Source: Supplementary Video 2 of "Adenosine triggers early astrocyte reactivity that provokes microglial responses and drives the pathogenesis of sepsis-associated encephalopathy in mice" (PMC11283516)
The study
The authors use mice given lipopolysaccharide to model sepsis-associated encephalopathy, and ask whether and how extracellular adenosine takes part in the brain's response to inflammation elsewhere in the body.

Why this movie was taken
It tests adenosine given outside the brain, without lipopolysaccharide. Astrocytes in the somatosensory cortex of a control mouse express GRABAdo1.0, a fluorescent sensor of extracellular adenosine, delivered by AAV (pseudocolour, dark blue through green to yellow for rising intensity). The head-fixed mouse, under isoflurane, is imaged through a cranial window by two-photon microscopy, in a single focal plane 60–80 µm below the surface. After a baseline of about 88 s, adenosine (20 mg/kg) is injected intraperitoneally together with SR101 (red), a dye that marks the injected solution in the blood. A companion movie uses saline plus SR101. One panel; printed labels give the time and the phase (baseline, or Ado & SR101 applied). The clock runs from 00:00 to 10:55 min over 300 frames, about 2.2 s apart. The caption mentions a 50 µm scale bar; none is visible in the first and last frames.

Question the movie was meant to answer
Does the sensor signal in the cortex change after the injection, and if so, when and where relative to the red dye?

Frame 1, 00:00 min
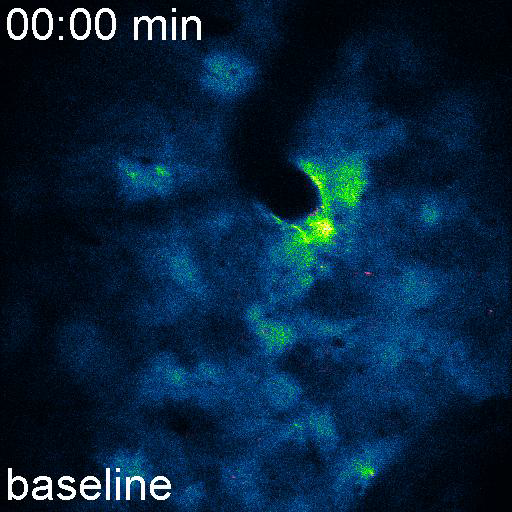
The astrocytes here lie in superficial somatosensory cortex, probably layer 1, and they carry on their membranes a sensor that brightens when adenosine binds outside the cell. One astrocyte group encloses a large vessel, whose unlabelled lumen is the dark bay. The thin, bright line along its wall fits endfeet, the astrocyte processes that cover brain vessels, and the brighter patches beside it are probably somata and thick processes. The diffuse signal elsewhere fits fine processes too small to resolve.

From other work, brain adenosine comes largely from the breakdown of released ATP and from transport out of cells, and it is kept low by uptake and by adenosine kinase, which is abundant in astrocytes. Blood adenosine is cleared within seconds to minutes, and endothelium both limits its passage and metabolises it. The experiment therefore asks whether a peripheral load can raise adenosine on the brain side, and whether any rise begins at vessels or across the tissue.

At rest, the sensor is dim in most cells and strongest beside the vessel. That pattern may reflect uneven viral expression as much as adenosine, so only change from here is informative. The lumen holds no detectable SR101; the few specks in that channel precede injection and are probably autofluorescence or noise.

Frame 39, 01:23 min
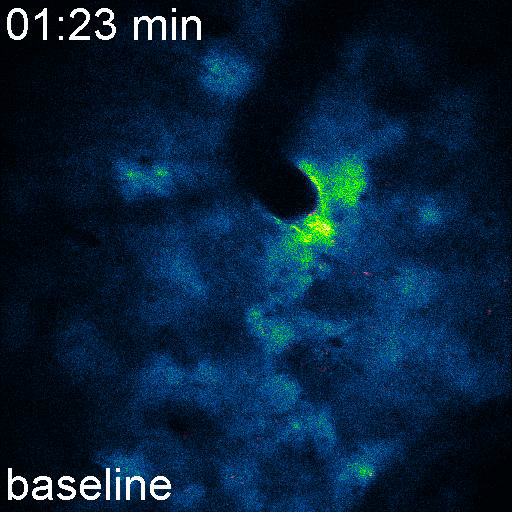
Extracellular adenosine around these astrocytes stays close to its resting level: no cell or patch of fine processes brightens and stays bright over the 83 s, and no wave crosses the tissue. GRABAdo1.0 responds within seconds in other work, so a strong, lasting surge in this plane should have shown. Steady supply and uptake would give this picture, and isoflurane probably helps by damping neuronal activity, but a stable signal alone does not tell us the concentration.

A few somata look slightly fainter and softer by the end; a small focus shift or bleaching explains that as well as a fall in adenosine does. Any later rise must exceed this drift.

The perivascular astrocytes remain brightest, and the vessel keeps about the same width, with no SR101 in its lumen. The specks in the SR101 channel, including those at the vessel wall, recur in the same places, which favours fixed autofluorescence over the noise I also suggested.

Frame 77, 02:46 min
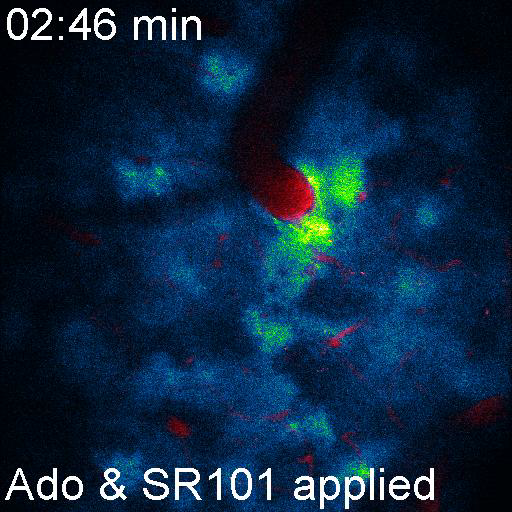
Solution absorbed from the peritoneum is now circulating through the cortex, and extracellular adenosine may be starting to rise around the astrocytes beside the large vessel. SR101 first registers in that vessel some 20 s after injection, then climbs steadily, as expected for gradual absorption. Thin capillaries and several formerly dark gaps between astrocytes fill too, identifying those gaps as vessels. The finer ones probably show later because they hold less dye.

By the end, the perivascular patches and the astrocyte along the vessel's upper stretch are roughly a tenth brighter than at baseline. The tissue as a whole has barely changed, and a few cells farther off are fainter. The rise is therefore local and small, and it comes as the tissue slips sideways and the thin endfoot line blurs, so a change of focus could also produce it.

The dye stays within vessel outlines, so there is no gross leak. It does not report blood adenosine, which is cleared separately.

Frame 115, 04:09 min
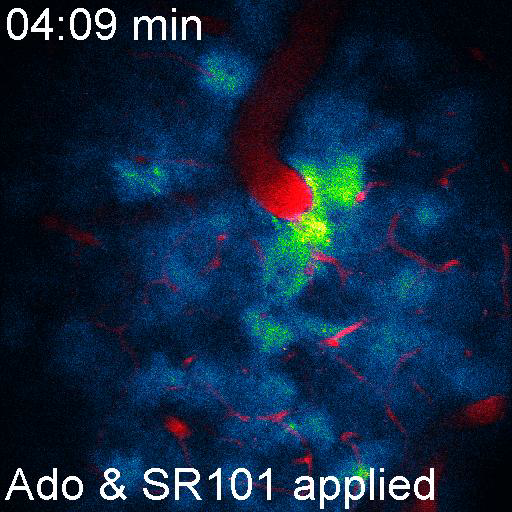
Extracellular adenosine now appears to be rising around the astrocytes nearest the large vessel, about 2 min 40 s after injection. Signal there is roughly 13% above baseline, and the astrocyte along the vessel's upper stretch has gained about a fifth. Across the tissue the gain is only about 5%, and cells far from that vessel have not yet risen. This could be adenosine reaching the perivascular side first, or being released there. The tissue is still slipping sideways, however, and an uneven focus shift could favour the same cells.

SR101 climbs in the large vessel and joins earlier fragments into branching capillaries. Astrocytes close to capillaries gain no more than those farther away, so nothing marks the capillaries as the entry route.

Dye now outlines the whole dark bay as a continuous tube. Its dimmer stretch fills little more than half the width of the dark band, so it probably lies above the focal plane and shadows the tissue at its flanks. SR101 stays within vessels, and the large vessel does not visibly widen.

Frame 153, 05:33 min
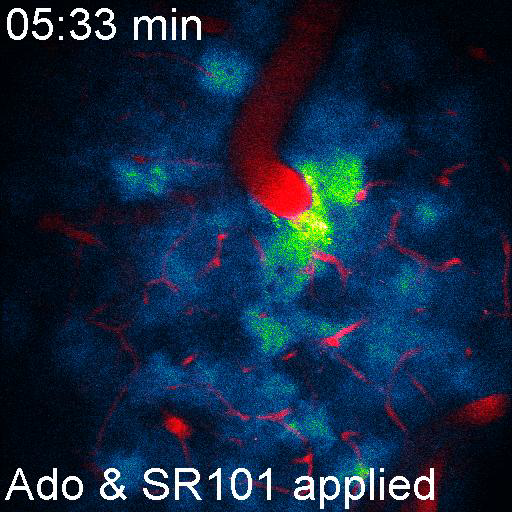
The rise in extracellular adenosine appears to be spreading beyond the large vessel about 4 min after injection. It stalls briefly around 04:30, then resumes after about 05:00, and by 05:33 the tissue as a whole is some 9% above baseline. Astrocytes around the large vessel remain ahead at nearly a fifth, with the patch at its tip up by about a third. Other somata and the diffuse signal of fine processes are now joining. A few cells remain below their starting level, so the gain is uneven.

The sideways slip has nearly stopped, which makes this stretch easier to trust than the last. Fine detail still changes slowly, such as a darker centre in one astrocyte near the large vessel, so focus is probably drifting a little.

The blood keeps gaining injected solution: the dimmer stretch of the large vessel brightens and capillary fragments join into long branches. Blood adenosine could be crossing or acting on the endothelium, or brain cells could be releasing their own. SR101 shows no tissue haze or astrocyte filling, but in rats a related sulforhodamine stayed in vessels for the first 10 min after intravenous injection (PMC3324425), so that proves little about the barrier.

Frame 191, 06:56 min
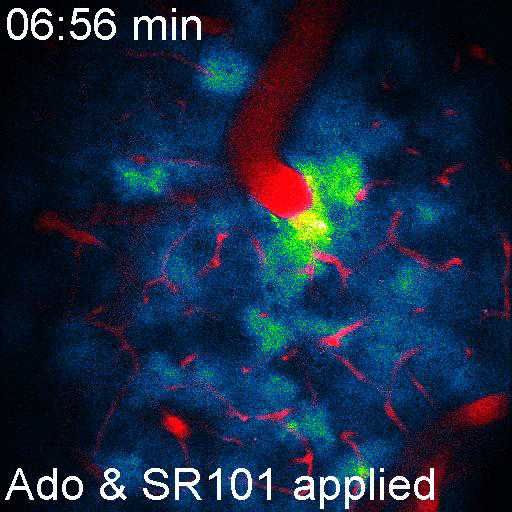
Extracellular adenosine appears to keep rising, and now through most of the tissue, about five and a half minutes after injection. The mean gain over baseline reaches about 15%, and the distant astrocytes are catching up: cells on the far side of the large vessel and deep among the capillaries have each added roughly another tenth or more. Astrocytes beside the vessel gain only a few per cent here, so the early perivascular lead is shrinking. The fine-process signal rises with the somata, which suits a diffusible signal reaching the whole tissue.

The overall pattern of bright and dim cells is kept while its intensity scales up. That favours sensor brightening over a new focal plane, although small focus changes continue: the astrocyte whose centre had darkened looks filled again.

SR101 still climbs, by about half in the dimmer stretch of the large vessel, while its tip is too close to display saturation to judge. Absorption is therefore still outrunning clearance of the dye. The large vessel does not dilate, and SR101 remains within vessels.

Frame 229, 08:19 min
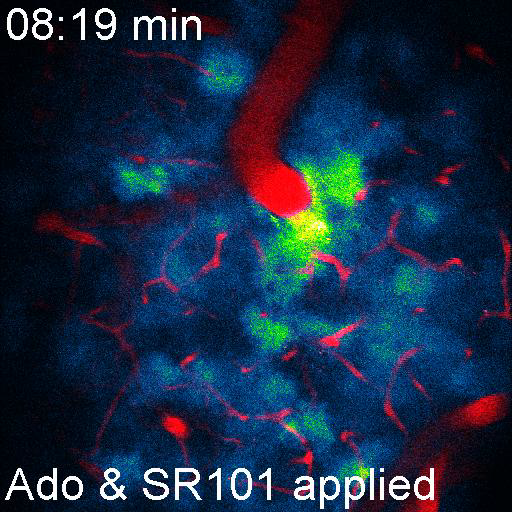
Extracellular adenosine now appears raised across nearly the whole tissue, almost 7 min after injection. The mean gain passes 15% and reaches about 20%, and roughly nine in ten patches of tissue are above baseline. Distant astrocytes keep gaining, and the patch at the tip of the large vessel is now nearly half brighter than at baseline. Cells that dimmed around the injection have returned to or slightly above their starting level. The spread among cells is wide, probably because sensor level, uptake and focus all differ from cell to cell.

A rise this slow, over minutes, is set by supply and removal, because the sensor itself answers within seconds in other work. Solution still entering from the peritoneum could sustain it. So could brain cells that keep releasing adenosine.

SR101 climbs more slowly in the large vessel and has nearly levelled off in several capillaries, so absorption and clearance of the dye are probably nearing balance. The large vessel keeps its width, and SR101 produces no haze around it.

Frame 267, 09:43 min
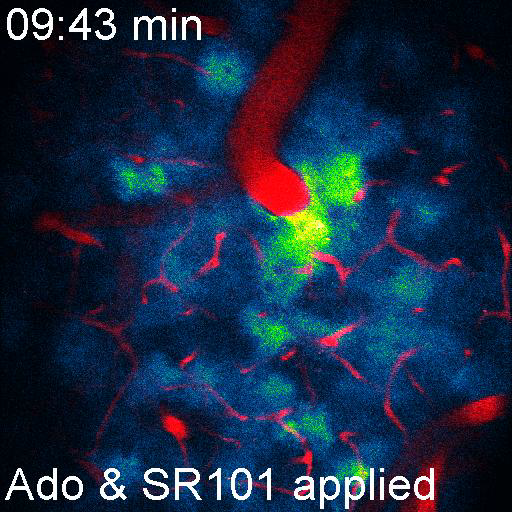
The rise in extracellular adenosine appears to level off just over 8 min after injection. The tissue peaks near 22% above baseline at about 08:55, then settles at about 19%. The astrocytes beside the large vessel hold their gain, with the tip patch about half brighter than at the start, while the middle of the tissue slips back a few per cent. Supply and removal of adenosine could be coming into balance, with uptake and adenosine kinase in astrocytes doing part of the removal.

Cells no longer move together: some somata still brighten while a small distant one fades. A shared change in adenosine would not easily split neighbours this way, so slow focus drift probably adds to the late differences. The small dark centre that returns in the astrocyte near the upper stretch of the vessel fits that.

SR101 holds nearly steady in capillaries and in the dimmer stretch of the large vessel; its tip is at display saturation. The large vessel keeps its width, and SR101 stays inside its wall.

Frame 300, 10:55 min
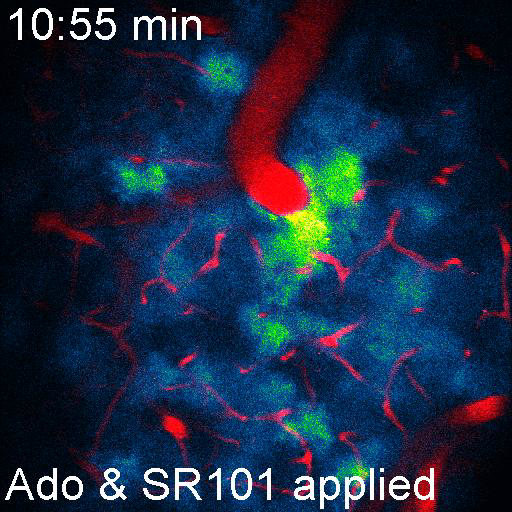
Extracellular adenosine around these astrocytes appears to end the recording above its resting level, about nine and a half minutes after injection. The tissue holds a plateau near 19% over baseline, with about 26% beside the large vessel and a smaller gain in fine processes farther off. Most of the tissue keeps its gain, but single cells drift apart: two somata away from the vessel are still brightening, while a small one is back at baseline. That late divergence probably owes something to focus.

SR101 edges up in the dimmer stretch of the large vessel and stays level in capillaries, without haze or dilation, so the dye remains in the circulation to the end. The solution reached cortical vessels first, and a sensor rise followed, early beside the large vessel and over the next minutes across the tissue.

Blood adenosine has a plasma half-life of about a minute in humans (PMC6415873), so continuing absorption would have to sustain any direct entry. Release by endothelium or brain cells would fit as well; the movie cannot separate these.

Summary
Astrocytes in superficial cortex report adenosine outside their membranes through GRABAdo1.0. At rest, the group beside a large vessel is brightest, perhaps because it expresses more sensor, and the tissue stays within 2–3% of its starting level through the 88 s baseline. After intraperitoneal injection, SR101 registers in the large vessel by 01:47, about 20 s later, and is plain by 02:46. It outlines branching capillaries by 05:33 and nearly levels off there by 08:19, without tissue haze.

Sensor signal follows more slowly. Astrocytes beside the large vessel gain about a tenth by 02:46. The tissue as a whole is about 5% up at 04:09, 9% at 05:33, 15% at 06:56 and 20% at 08:19. It peaks near 22% at about 08:55 and then holds near 19%. Somata and fine processes both rise. No sharp wave crosses the tissue.

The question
Yes: the sensor signal in the cortex rises after the injection. It begins beside the large vessel within about a minute of the dye's arrival and spreads through most of the tissue over the next six minutes, lagging the dye. In the companion saline movie the dye fills vessels in the same way, but sensor signal falls by about 8% and does not rise, so neither the dye nor an injection as such accounts for the gain.

Two cautions remain. The tissue slips sideways from injection until about 04:30, and fine detail keeps changing slowly, so focus drift contributes to individual cells and may exaggerate the early perivascular lead. However, most of the rise comes after the sideways slip has nearly stopped, and it scales up a pattern that is largely kept. These are also one movie each, on a display intensity scale. The rise does not show whether blood adenosine crossed or brain cells released their own. In other work adenosine acting on endothelial A1 and A2A receptors loosens the barrier (PMC4557218), so the blood load could also act indirectly.

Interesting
1. The gain starts near the large vessel, yet farther off, astrocytes close to capillaries gain no more than those between them. Adenosine could enter or be released around larger vessels first, or focus could have tilted at injection. My confidence in the ordering is moderate and in its cause low. Motion-corrected stacks with a reference fluorophore and an adenosine-insensitive sensor would separate these; blocking nucleoside transporters would test entry.

2. The perivascular astrocytes are brightest before injection. This could reflect higher resting adenosine at the vessel, though uneven viral expression is likelier. The pattern is certain; its cause is not. The sensor is built on the human A2A receptor, and the A2A antagonist ZM-241385 lowers its resting signal (PMC10830686), so the part that antagonist removes, normalised to a co-expressed reference, would show resting adenosine.

3. The large vessel shows no clear dilation, although adenosine dilates brain arterioles in other work. It may be a vein, already be dilated by isoflurane, or see little adenosine at its muscle. I am moderately sure of the stable width, less of the reason. Vessel typing, preloaded dye, awake imaging and topical adenosine would help.

